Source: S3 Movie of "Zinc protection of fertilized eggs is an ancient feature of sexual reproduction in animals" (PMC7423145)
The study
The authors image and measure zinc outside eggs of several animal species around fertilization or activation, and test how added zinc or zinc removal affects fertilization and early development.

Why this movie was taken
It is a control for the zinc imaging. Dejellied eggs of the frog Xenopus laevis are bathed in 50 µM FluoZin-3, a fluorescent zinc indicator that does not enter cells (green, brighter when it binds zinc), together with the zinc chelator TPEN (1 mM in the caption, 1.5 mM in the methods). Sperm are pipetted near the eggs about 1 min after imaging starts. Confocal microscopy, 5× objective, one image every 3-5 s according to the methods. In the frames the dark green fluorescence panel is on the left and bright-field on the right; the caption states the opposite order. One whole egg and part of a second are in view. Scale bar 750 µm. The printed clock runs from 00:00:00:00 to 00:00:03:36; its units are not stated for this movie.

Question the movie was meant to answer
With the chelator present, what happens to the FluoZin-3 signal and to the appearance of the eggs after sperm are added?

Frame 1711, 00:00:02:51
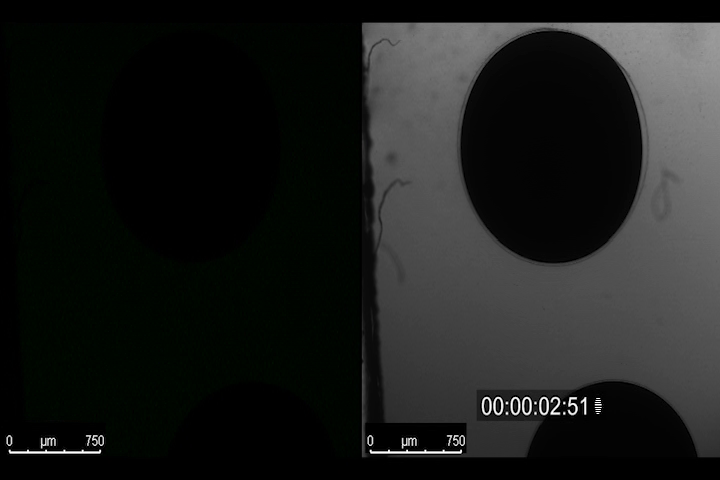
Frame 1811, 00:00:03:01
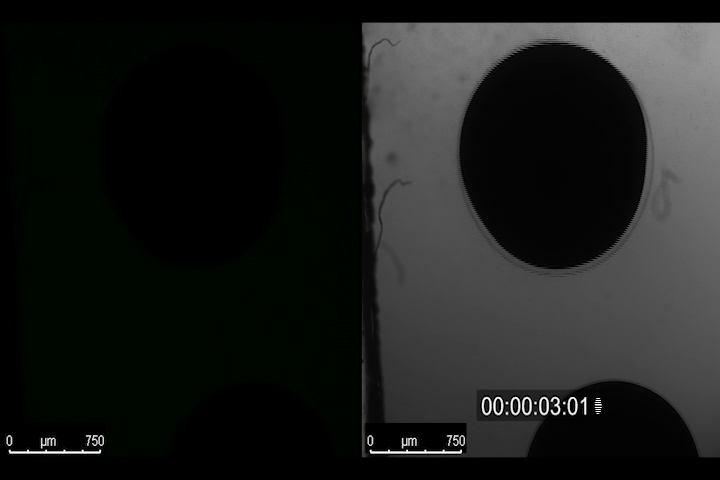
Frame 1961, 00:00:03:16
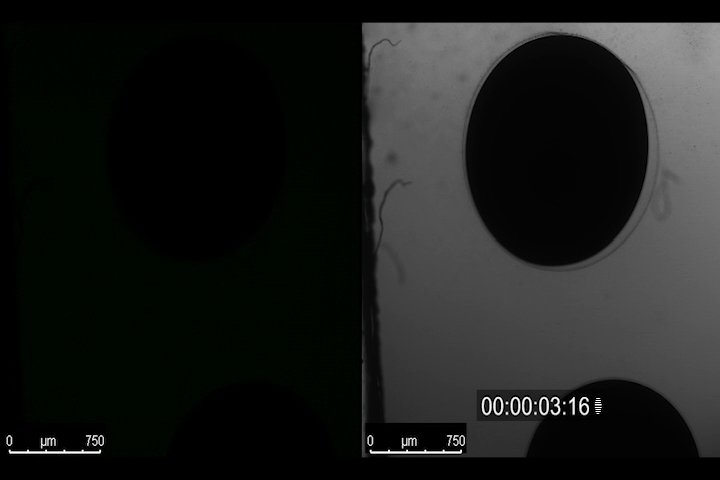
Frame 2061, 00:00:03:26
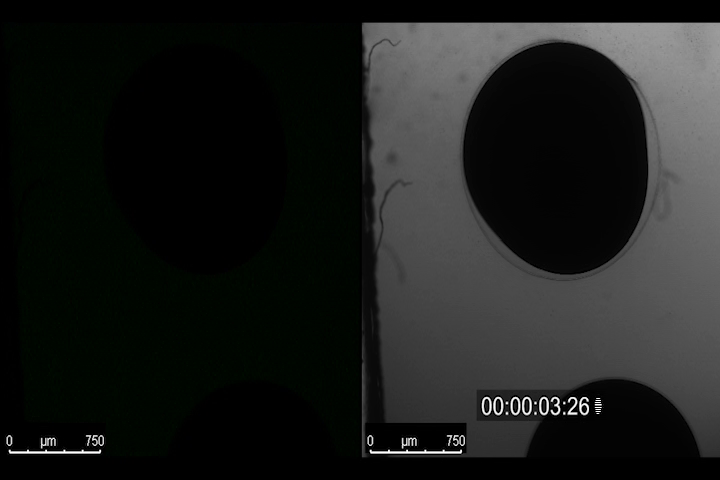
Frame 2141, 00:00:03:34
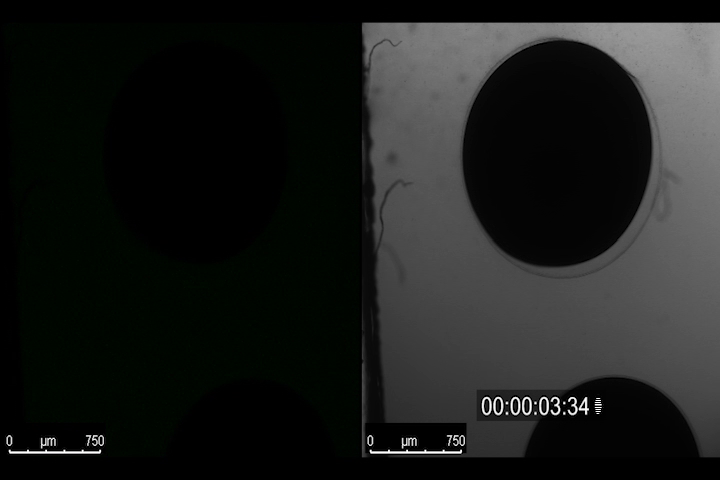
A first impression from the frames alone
The activated egg appears to oscillate in shape, with a period of about 25 images. Seen: read by eye from the close-ups (error about 1%), the cell's width peaks near 02:41, falls about 4% by 02:53, peaks again near 03:06, falls again by 03:18, and peaks again near 03:34. Length runs roughly opposite: it is longest near 02:51-02:53, 03:18 and 03:36, and shorter near 03:06-03:12 and 03:34. The earlier notes treat the narrowing at 02:51 and the later flattenings as separate events. Together they look like two or more cycles of one rhythm, roughly 75-125 s at the reported 3-5 s per image. Known: the classical Xenopus surface contraction waves follow the cell cycle (tens of minutes), and the post-fertilization cortical contraction is usually described as one contraction and relaxation. Rho and F-actin waves with periods of around a minute or two occur in frog and echinoderm egg cortex, but they do not usually deform the whole cell. Inference: the cortex may have entered an excitable contractile state that is strong enough, or the egg soft enough once its envelope lifts, to change cell shape. TPEN, overactivation or polyspermy could each contribute. A free egg rocking could mimic the width change, but viscous settling should not repeat.

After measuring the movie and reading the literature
One activated frog egg pulses in shape
Minutes after activation, one frog egg in the zinc chelator squeezes and relaxes for about two and a half cycles, and one of two eggs without the chelator shows a smaller, less complete version.

The tests that would name the cause could not be run: there is no actin, myosin or Rho label, no inhibitor, no side view, and the movie ends after about two and a half cycles. What follows is a firm observation with an untested mechanism.

In one egg, the only whole egg in this movie, the outline squeezes, relaxes and squeezes again after the envelope lifts. Width/height goes from 0.985 to 0.921, back to 1.004, down to 0.907 and up to 0.996. Before activation the outline varies by 0.11-0.15% rms; afterwards by 2.7-2.8% or more. The first reader was right about this.

The contour shows how. A flattened zone starts high on the left and travels to the bottom while another travels down the right in the opposite sense; the left one then restarts. Rigid in-plane rotation cannot do that. A ring-like constriction would (inference). Egg and envelope also rock vertically together, and rolling of a dimpled egg is not excluded.

Several measurements go against a clean rhythm. Left-hand waves start about 30 and then 19 images apart, the autocorrelation peak is only 0.36, an extra dip appears, and the second right-hand band is irregular. A background patch has an unexplained 2-3 pixel offset late on, although it does not oscillate. Seconds are inferred: 3-5 s per image gives about 75-140 s per cycle, but S1 Fig F seems to imply about 1 s per image.

Across movies the strong form is seen in 1 of 6 eggs measured. One of two chelator-free fertilised eggs shows a weaker version: its top edge peaks at 280 and 410 s while debris stays still, but only one of four width levels cycles clearly. The other narrows once. Two ionomycin eggs show no cycle, and the neighbour's visible arc shows none. Most of these were followed too briefly, or too partially, to count as negatives. TPEN therefore seems not to be required, on the strength of one partial egg; whether it changes the size cannot be told.

Active cortical contraction is the best explanation, at about 0.6. The paper mentions envelope lifting and a cortical contraction, not repetition; S1 Fig F prints out-of-round stills without comment. Periodic cortical contraction waves of 80-150 s are known in mouse embryos, and 80 s Rho patterns in frog and starfish oocytes. What is left as new is the large whole-egg deformation minutes after frog activation. Longer recordings of many eggs, with and without TPEN, from the side and with actin labelled, would settle it.

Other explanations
1. Rocking or rolling as sole cause (0.12): for, egg and envelope shift vertically together by ~14 px; against, cell deforms relative to the envelope and flats move in opposite senses, which excludes rigid in-plane rotation. Out-of-plane rolling of a dimpled egg is not excluded; needs a side view or surface marks.
2. Passive slumping or gravitational settling of a softened egg (0.12): against, it should not restart with equal size; for, swelling and lifting precede it.
3. One cortical contraction with elastic rebound (0.12): against in the main egg (0.921 then 0.907, no decay); fits S1.
4. Imaging or stage artefact (0.03): background does not oscillate; a 2-3 px offset in it is unexplained.
5. TPEN toxicity, overactivation or polyspermy as the trigger or amplifier: may overlap with any of the above. The S1 egg argues TPEN is not required, but this rests on 1 egg. Overactivation is described as an irreversible contraction. Sperm entries are not visible.

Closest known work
Nearest opened: PMC8982894 (passages). Periodic cortical waves of contraction in mouse embryos, period 150 s at zygote to 80 s at 8-cell, and it cites such waves in starfish and frog oocytes with Rho patterns of 80 s and 20 µm. Same: similar period, travelling curvature change. Left as new: a large whole-outline deformation in a frog egg minutes after activation, in 1 egg strongly and 1 partly.
PMC9206115 (passages): frog and starfish Rho/F-actin waves; local, no whole-egg shape in passages read.
PMC4227238 (passages): Xenopus activation; a cortical contraction and a surface contraction wave, no repeat within minutes in passages read.
PMC11121189, PMC12071386 (passages): overactivation, irreversible contraction and swelling, no oscillation in passages read.
PMC13669407 (passages): later zinc paper, no shape pulsation found.
PMC6264906, PMC10866705, PMC4709586 (abstracts only): starfish surface contraction waves; ascidian shape change after fertilisation; actomyosin droplets deforming without a clear period.

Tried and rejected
Fixed 25-image period: not established (30 then 19 images between left band starts). TPEN required: argued against by S1, 1 partial egg. In-plane rotation: rejected by opposite-going bands. S2 and S1 upper as clean negatives: rejected, too short. The S1 lower rms of up to 2.8% in a check is not used: a stricter arc in a check gives at most ~1.2%, against ~1.7% for the same arc in the main egg. First S1/S2 contours used wrong centres and were redone. Threshold 40 in S1 failed. A failed script was rerun. Neighbour egg: arc only, weak evidence, and its activation was not tested.

